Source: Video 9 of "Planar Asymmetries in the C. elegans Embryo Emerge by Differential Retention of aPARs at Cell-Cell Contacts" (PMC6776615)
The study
The authors film live embryos at about the 6- to 8-cell stage, when left-right asymmetry arises, and follow cortical myosin and the anterior/apical polarity proteins PAR-3, PAR-6 and PKC-3 in normal and perturbed embryos.

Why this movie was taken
It compares PAR-3 across genetic backgrounds. Four embryos side by side, labelled left to right: WT (wild type); gsk-3 RNAi (depletes the kinase GSK-3); cdc-42 RNAi (partial depletion of the Rho GTPase CDC-42); pac-1(xn6) (mutant for PAC-1, a RhoGAP that inactivates CDC-42). All express PAR-3::GFP, shown in greyscale; brighter means more PAR-3. The left side of each embryo is shown, probably as projections of apical confocal sections. Time zero is completion of division of the cell ABp; the printed clock runs from 00:00:00 to 00:08:40, about 10 s per frame. Scale bars 5 µm. Whether brightness is matched between panels is not stated.

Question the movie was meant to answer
Where is PAR-3 in the cells over time, and does this differ between the four backgrounds?

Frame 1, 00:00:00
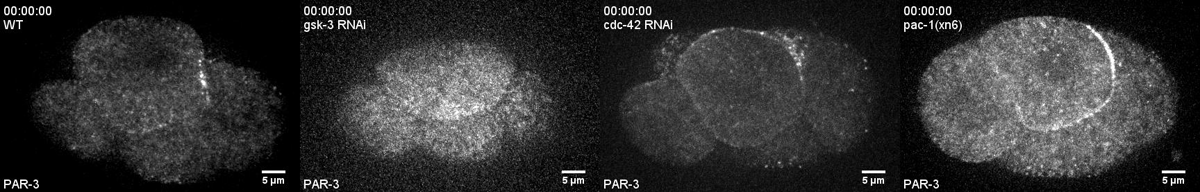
These are four C. elegans embryos, at roughly the six-cell stage, seen from the left as ABp finishes dividing; the large dorsal cell in each is probably its left daughter, ABpl, with anterior likely to the left. PAR-3 is a scaffold that works with PAR-6 and the kinase PKC-3 to mark the outward-facing, apical cortex. Earlier work showed that cadherin contacts recruit PAC-1, which is thought to switch CDC-42 off there, leaving it active at the free surface to recruit PAR-6 and PKC-3 [PMC13015541]. The movie asks whether PAR-3 placement also depends on this circuit, and on GSK-3, whose role here is less obvious.

At time zero the wild-type cell has little apical PAR-3 above its grainy cytoplasmic pool, but clusters of it form a short beaded row at the presumed posterior border. The gsk-3 RNAi embryo is noisy and mostly diffuse, with a hazy band of extra PAR-3, about a quarter brighter than the cell interior, along ABpl's ventral border. After cdc-42 depletion, PAR-3 outlines much of the cell, with puncta nearby, so cortical association survives partial CDC-42 loss. In pac-1, PAR-3 forms a strong, continuous arc along the posterior edge and a weaker ventral line, consistent with lost exclusion from contacts. Brightness may not be matched, so distribution within each embryo is the safer comparison.

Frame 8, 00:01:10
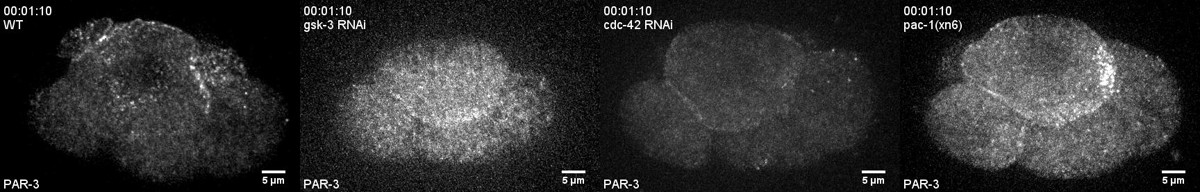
Clearing the last division, the embryos begin to redistribute cortical PAR-3, and they diverge in how they do it. The wild type gains PAR-3 clusters: puncta accumulate at its anterior-dorsal edge and behind the beaded posterior row, probably partly on neighbours such as ABar and ABpr, and sparse puncta now dot the ABpl surface. This fits early apical assembly. After cdc-42 depletion, the bright posterior arc instead shortens stepwise and is gone by about 50 s, leaving a faint outline. Cortical PAR-3 there therefore persists less well than the first note implied, though tilting of the border could contribute. In pac-1, the smooth arc broadens and breaks into a patch of clusters, by spreading or by the cortex turning face-on.

Both cdc-42 and pac-1 embryos gain a thin line at the anterior-ventral contact, so neither that line nor the initial arc is specific evidence of lost PAC-1 exclusion. The gsk-3 embryo shows no apical clusters; its hazy ventral band narrows along the border with the ventral cell, probably EMS, as if PAR-3 there were settling onto the contact or the border were turning edge-on.

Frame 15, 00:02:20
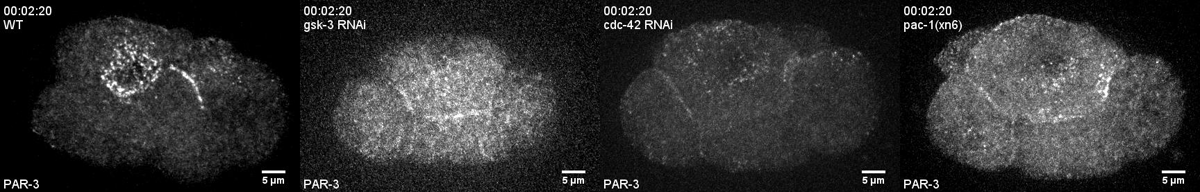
Wild-type ABpl assembles its apical PAR-3 domain. Scattered clusters brighten, encircle the dim centre by about 01:40, then draw into a tighter, denser ring that is partly filled by 02:20. Actomyosin flow toward the apical centre probably carries them, as in the zygote, while local recruitment adds more; myosin is not shown here, but in the study's wild-type myosin movie a myosin ring surrounds ABpl's centre at the same age. The dim centre may be the underlying nucleus excluding cytoplasmic PAR-3. Behind ABpl, the beaded row consolidates into one continuous contact line.

The perturbed embryos build no such ring. After cdc-42 depletion, small puncta appear on ABpl from about 01:40 but stay sparse and scattered, suggesting weakened assembly or gathering rather than complete loss. In pac-1, the posterior patch shrinks to a short contact line as clusters spread onto the adjacent surface, consistent with movement off the border or its tilting. The gsk-3 embryo still lacks distinct apical clusters, while PAR-3 sharpens into thin lines at ABpl's anterior and ventral contacts by about 01:40. Contact PAR-3 occurs in all four; the compact apical ring distinguishes wild type so far.

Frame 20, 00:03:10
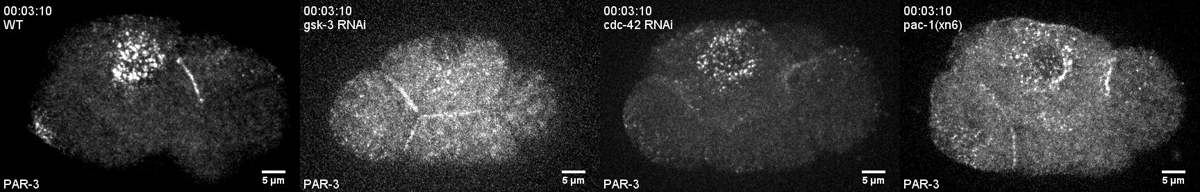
The apical PAR-3 programme now runs in three of the four embryos, at different paces. Wild-type ABpl closes its ring: clusters move into the dim centre and merge into fewer, larger, brighter ones, leaving a filled, compact patch by 03:10. Inward cortical flow plus PAR-3 oligomerisation would explain this. The anterior cell, probably ABal, starts gathering clusters at its outer tip from about 02:50, so assembly is not unique to ABpl. Meanwhile a ventral furrow, visible from about 02:40, deepens as EMS divides, with no comparable furrow yet in the other embryos.

The ring no longer distinguishes wild type. After cdc-42 depletion, scattered puncta encircle ABpl's centre by 02:40, then tighten and brighten; in pac-1, clusters spread from a posterior crescent into an uneven ring, heaviest posteriorly. Both resemble wild type about a minute earlier, suggesting lateness rather than failure. As EMS is late too, the lag may not be specific to polarity; residual CDC-42 may also suffice, and single embryos vary in tempo.

The gsk-3 embryo instead sharpens contact lines meeting at a three-cell junction, with no distinct ring, so PAR-3 reaches cortex there but is not gathered apically.

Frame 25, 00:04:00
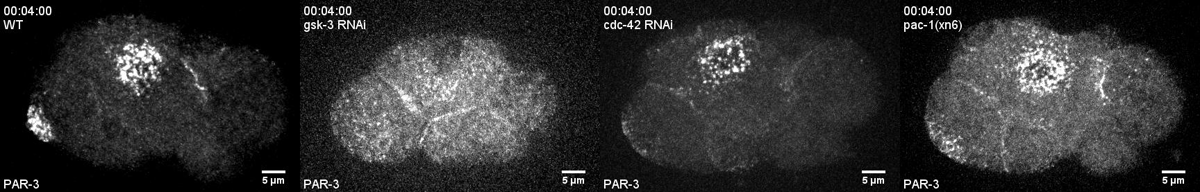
The embryos that can gather apical PAR-3 are now mostly condensing it rather than starting new domains. In pac-1, ABpl's posterior crescent breaks into clusters by 03:20, and these close in from all sides until, by 04:00, a dense, nearly even patch surrounds a small dim centre. Apical gathering without PAC-1 is therefore late and skewed but not blocked. EMS also begins to furrow in pac-1 only at about 03:40, roughly a minute after wild type, so part of the lag may be general tempo. After cdc-42 depletion, ABpl's ring also tightens and its puncta coarsen, probably by merging, but the centre stays more open.

Wild-type ABpl still tightens: its clusters' mean distance from the patch centre falls from about 3.8 to 3.4 µm while their summed PAR-3 rises. The probable ABal packs its clusters into a dense cap at its outer tip, brightened partly by the edge-on view. The matching cell gathers looser clusters in pac-1 and shows only a faint rim after cdc-42 depletion. The wild-type posterior contact line weakens and becomes patchier, through PAR-3 loss or tilting.

In gsk-3, sparse puncta now stand out on ABal and, more faintly, near ABpl's centre. PAR-3 can thus cluster on free surfaces there, but no dense patch forms.

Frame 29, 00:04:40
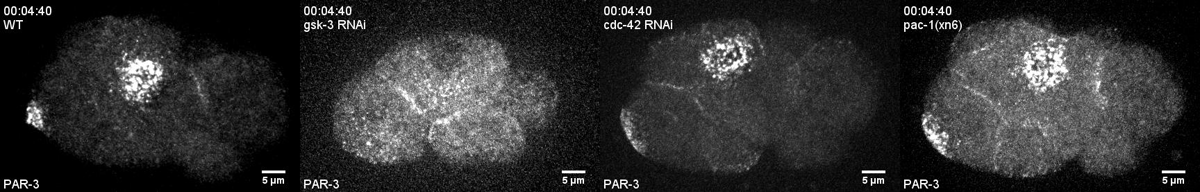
The pac-1 and cdc-42-depleted embryos keep catching up with wild type. In pac-1, clusters on ABpl fill the dim centre by about 04:30, more than a minute after wild type, then form a compact patch. After cdc-42 depletion, ABpl's ring tightens and its centre narrows but stays partly open. In both, the probable ABal strengthens its outer-edge PAR-3, as a dense cap in pac-1 and, from about 04:30, a clearer crescent after cdc-42 depletion. The cdc-42-depleted embryo's ventral furrow, probably EMS dividing, deepens only at about 04:20, a minute and a half after wild type. Late gathering therefore accompanies a late division and need not be a direct effect of less CDC-42.

Wild-type ABpl holds its patch compact while the whole patch moves about 3 µm ventrally, probably as the cell itself begins to shift. Its posterior contact line fades steadily, by PAR-3 loss or tilting. ABal's cap looks smaller, through compaction or by turning out of view.

In gsk-3, PAR-3 on the contact lines becomes more beaded near the three-cell junction, and puncta persist on the exposed surfaces of ABal and ABpl without drawing into a patch.

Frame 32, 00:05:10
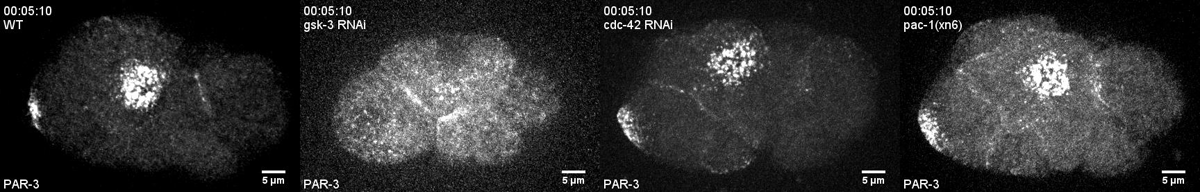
The cdc-42-depleted embryo now completes apical gathering. In its ABpl, coarse PAR-3 clusters occupy the formerly open centre by about 05:00, turning the ring into a looser version of the wild-type patch, and the probable ABal thickens its outer crescent into a dense cap. Gathering there was late rather than lost, although residual CDC-42 means the result cannot show that CDC-42 is dispensable.

In wild type and pac-1, ABpl keeps a compact patch while clusters shift within it, so recruitment, gathering and loss are probably near balance. Both patches also travel ventrally, by about 2 µm here and 5 µm since 04:00 in wild type, while wild-type ABal's cap drifts slightly dorsally. Opposite drifts argue against a simple roll of the whole embryo, so ABpl itself probably moves as left-right asymmetry develops. The wild-type posterior contact line stays weak, with only a one-frame sharpening at 05:10.

In gsk-3, small puncta stand out on the exposed surfaces of both ABal, where some surround a dim area, and ABpl, but remain sparse and dim beside persistent contact lines. PAR-3 may therefore form clusters on these surfaces without being enriched or drawn together effectively, though noise makes this tentative.

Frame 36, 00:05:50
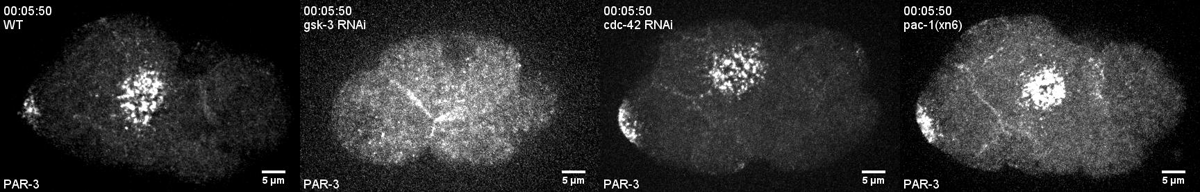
Wild-type ABpl now loosens the apical patch it had held for about two minutes. Its PAR-3 clusters stay packed until about 05:30, then separate from 05:40, and by 05:50 dark gaps split a patch that has stretched dorsoventrally, with some clusters drawn out toward the anterior. Summed PAR-3 in the patch is almost unchanged, so spreading comes before loss; weaker inward actomyosin pull or stretching of the surface could open it. The probable ABal's cap also looks looser, though it is seen edge-on.

The cdc-42-depleted ABpl starts to loosen at nearly the same time: its clusters' mean distance from the patch centre rises from about 3.2 to 3.6 µm by 05:50, as in wild type, although its patch filled much later. Its ABal keeps a dense cap. In pac-1, both cells keep compact PAR-3, and PAR-3 draws a more continuous anterior-ventral contact line from 05:40.

In gsk-3, the surface puncta on ABal begin to fade without having built a patch, whereas contact lines meet clearly at the three-cell junction. Gathering, more than cortical association, still appears to be what fails.

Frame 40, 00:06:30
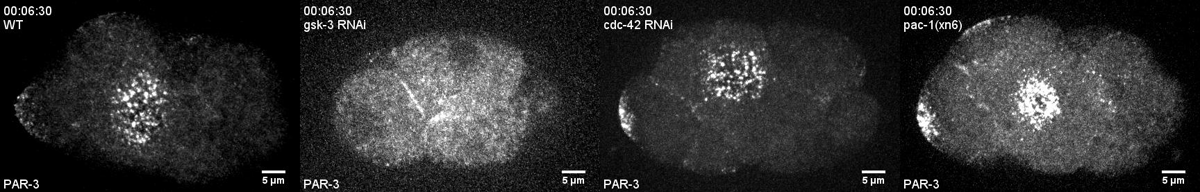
The apical patches now pass from gathering to dispersal, and not only in wild type. In wild-type ABpl, PAR-3 clusters move apart, dark gaps reopen the centre by 06:10, and the patch stays broad and dorsoventrally stretched. Its summed PAR-3 falls by about a third between 05:50 and 06:30 while cytoplasmic signal barely changes, so clusters now lose PAR-3 as well as spreading; bleaching alone would not explain that. The probable ABal's cap breaks into dimmer, scattered puncta.

After cdc-42 depletion, ABpl's clusters spread into a still wider, sparser patch by 06:20, but their summed PAR-3 falls only slightly, and ABal's cap thins. This patch filled nearly two minutes after wild type's yet loosened almost together with it, so dispersal may follow a cell-cycle cue rather than time since assembly. In the zygote, PAR-3 clustering declines as polarity maintenance begins, which depends on the mitotic kinase PLK-1 [PMC5563072].

In pac-1, ABpl's patch stays densest, with only small gaps and a fraying ventral edge, and has moved ventrally by about 7 µm since 04:30. The gsk-3 embryo keeps its contact lines and forms no patch; ABal's surface puncta have faded.

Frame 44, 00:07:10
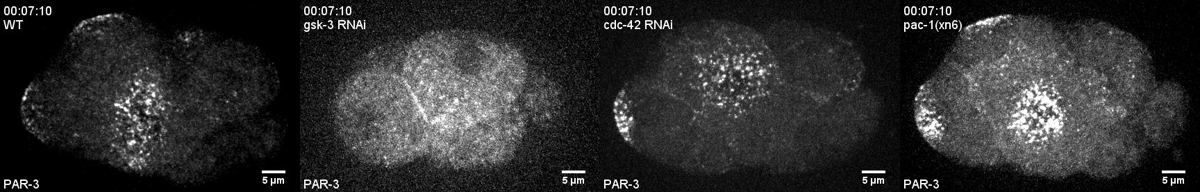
Apical dispersal now reaches the pac-1 embryo, so all three patch-forming embryos disassemble in turn. In pac-1, gaps open in ABpl's patch from 06:40 and widen by 07:00 as the clusters spread outward, while their summed PAR-3 hardly falls; spreading again comes before loss. It filled and loosened each a little over a minute after wild type, so its apical programme looks shifted later rather than prolonged; that fits either a cell-cycle cue or a fixed time since assembly.

In wild-type ABpl, the clusters become finer and dimmer with little further spreading, so PAR-3 loss or cluster break-up now dominates. After cdc-42 depletion, ABpl's clusters shrink and scatter and lose about half their summed PAR-3, and its outline looks rounder, perhaps from mitotic rounding. ABal's cap there and in pac-1 broadens into separate clusters. P2 divides meanwhile: a small posterior cell, presumably P3, becomes distinct in wild type, pac-1 and gsk-3 by about 07:00.

A dorsal-anterior cell in wild type gains a thin outer crescent. The study's right-side movie shows ABar and ABpr with dorsal PAR-3 patches by about 02:00, so this is probably one of these turning into view.

In gsk-3, the anterior contact line persists while its partner fades, still without a patch to disperse.

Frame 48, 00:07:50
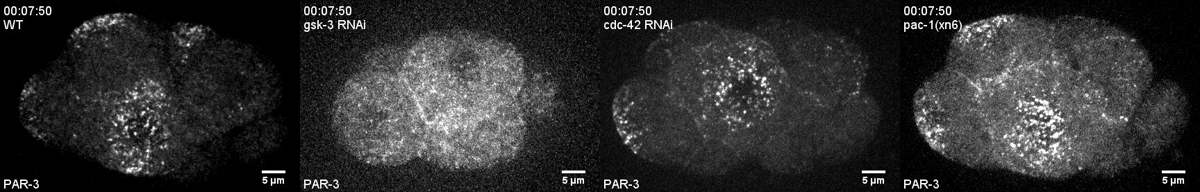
In the three embryos that built a patch, ABpl keeps dispersing its apical PAR-3. Wild-type and cdc-42-depleted cells now lose clusters from the centre, leaving open rings by about 07:40. Outward cortical movement would explain this, helped by cluster break-up, as the puncta after cdc-42 depletion also become fewer. In pac-1, gaps widen, the dense core thins into separate clusters, and summed PAR-3 drops by more than half, so real loss now follows the spreading there too.

In cdc-42-depleted and pac-1 embryos, the remaining PAR-3 shifts ventrally by about 2 µm. In wild type, which travelled 8 µm between 03:30 and 05:40, it hardly moves. ABpl probably moves or turns as the embryo's left-right asymmetry develops.

The probable ABal also spreads its cap, whereas wild-type dorsal cells display more puncta, more probably by turning into view than by fresh recruitment. In pac-1, dorsal-anterior PAR-3 broadens and contact lines strengthen around ABpl, so apical loss is not a general loss from cortex. In gsk-3, the anterior contact line persists at steady strength, without patch formation.

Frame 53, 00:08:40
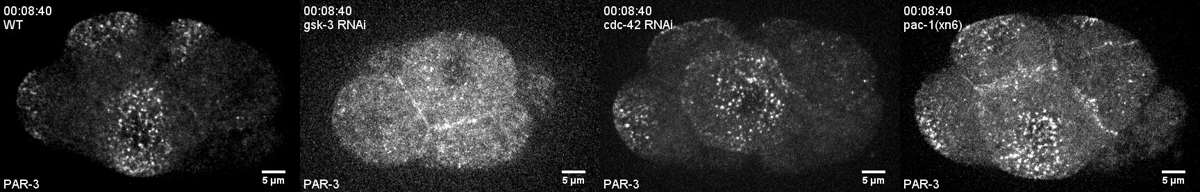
The three patch-forming embryos finish the movie still with dispersed apical PAR-3 on ABpl, as discrete clusters. Pac-1 changes most: gaps merge into a dim centre from about 08:00, opening its dense patch into an uneven ring, while the clusters shift another 5 µm ventrally, probably as the cell moves or turns. After cdc-42 depletion, clusters stay scattered over a wide, round area. Wild-type ABpl changes little, keeping a loose field of fine puncta, so dispersal there has slowed. If a mitotic cue drives this, ABpl's division is not reached here. On the dorsal side of the wild-type and pac-1 embryos, other AB cells now show broad fields of puncta.

PAR-3 at contacts behaves separately. In pac-1, borders behind and above ABpl strengthen as the patch loosens. In gsk-3, the anterior line persists to the end, and a second line grows from the three-cell junction between 08:20 and 08:40.

Overall, apical gathering comes late in pac-1 and after partial cdc-42 loss in these single embryos, where EMS also divided late, so the lag is not clearly specific to polarity. With gsk-3 depleted, PAR-3 made only sparse, passing surface puncta and no dense patch, while staying at contacts.

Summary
PAR-3 is a cortical scaffold that helps mark the outward-facing surface of early embryonic cells. After ABp divides, wild-type ABpl starts with little apical PAR-3. It assembles scattered clusters, draws them into a ring by about 02:20 and fills the ring into a patch by 03:10, which tightens until about 04:20. Cortical actomyosin flow probably carries the clusters while recruitment and merging enlarge them; myosin is not shown here, but the study's wild-type myosin movie has a ring at the same place and age. The patch travels about 8 µm ventrally between 03:30 and 05:40, probably with ABpl itself. It loosens from about 05:40, then loses PAR-3 from about 06:00, ending as finer, scattered clusters. The probable ABal builds and loses a similar cap.

The pac-1 embryo fills its patch by about 04:30, loosens it from about 06:45 and loses PAR-3 from about 07:20. After partial CDC-42 depletion, clusters fill the centre only by about 05:00, loosen by 05:50 and lose PAR-3 from about 06:30. The gsk-3 embryo forms no dense patch: sparse puncta come and go on ABal and ABpl, most clearly between about 03:40 and 06:00, while PAR-3 stays on contact lines.

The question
The movie answers this partly. PAR-3 gathers apically in wild type, cdc-42 RNAi and pac-1; in gsk-3 RNAi surface puncta appear but do not gather. At 03:10 wild type has a filled patch, cdc-42 and pac-1 have rings, and gsk-3 has mainly contact lines. By 05:10 the first three all have patches; by 06:30 wild type and cdc-42 are dispersing while pac-1 stays denser; by 08:40 all three are dispersed. Contact PAR-3 occurs in every background, so it is not specific to losing PAC-1. Calling the pac-1 and cdc-42 lags a polarity defect is premature: EMS also furrows about a minute (pac-1) and a minute and a half (cdc-42) after wild type, and another wild-type embryo of this study loosens its patch only at about 06:40. One embryo per condition, residual CDC-42, unmatched brightness and the noisy gsk-3 signal limit conclusions further.

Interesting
First, the cdc-42-depleted patch fills nearly two minutes after wild type's but loosens within about 10 s of it. Dispersal may follow the cell cycle rather than patch age. Confidence is low to moderate, because pac-1 fits either timer and wild-type embryos vary by about a minute. Filming PAR-3 with a histone marker, and delaying mitotic entry, would test this.

Second, contact and apical PAR-3 behave separately: gsk-3 contact lines persist without a patch, and pac-1 borders strengthen as its patch opens. In the study's gsk-3 myosin movie, myosin in ABpl gathers at contacts early on and forms no clear apical ring, so missing inward flow could leave PAR-3 puncta scattered. Confidence is moderate for two pools and low for the cause, since tilting borders can mimic gain or loss. Volumetric imaging of PAR-3 with myosin and a membrane marker would help.

Third, in all three patch-forming embryos clusters spread apart before their summed PAR-3 falls, by about 20 s in wild type and 30 to 40 s in the others. Relaxed inward pull may therefore precede cluster disassembly. Confidence is moderate for the order and low for the cause, because display saturation hides early loss. Tracking clusters alongside myosin, then inhibiting myosin or PLK-1 acutely, would separate flow from turnover.

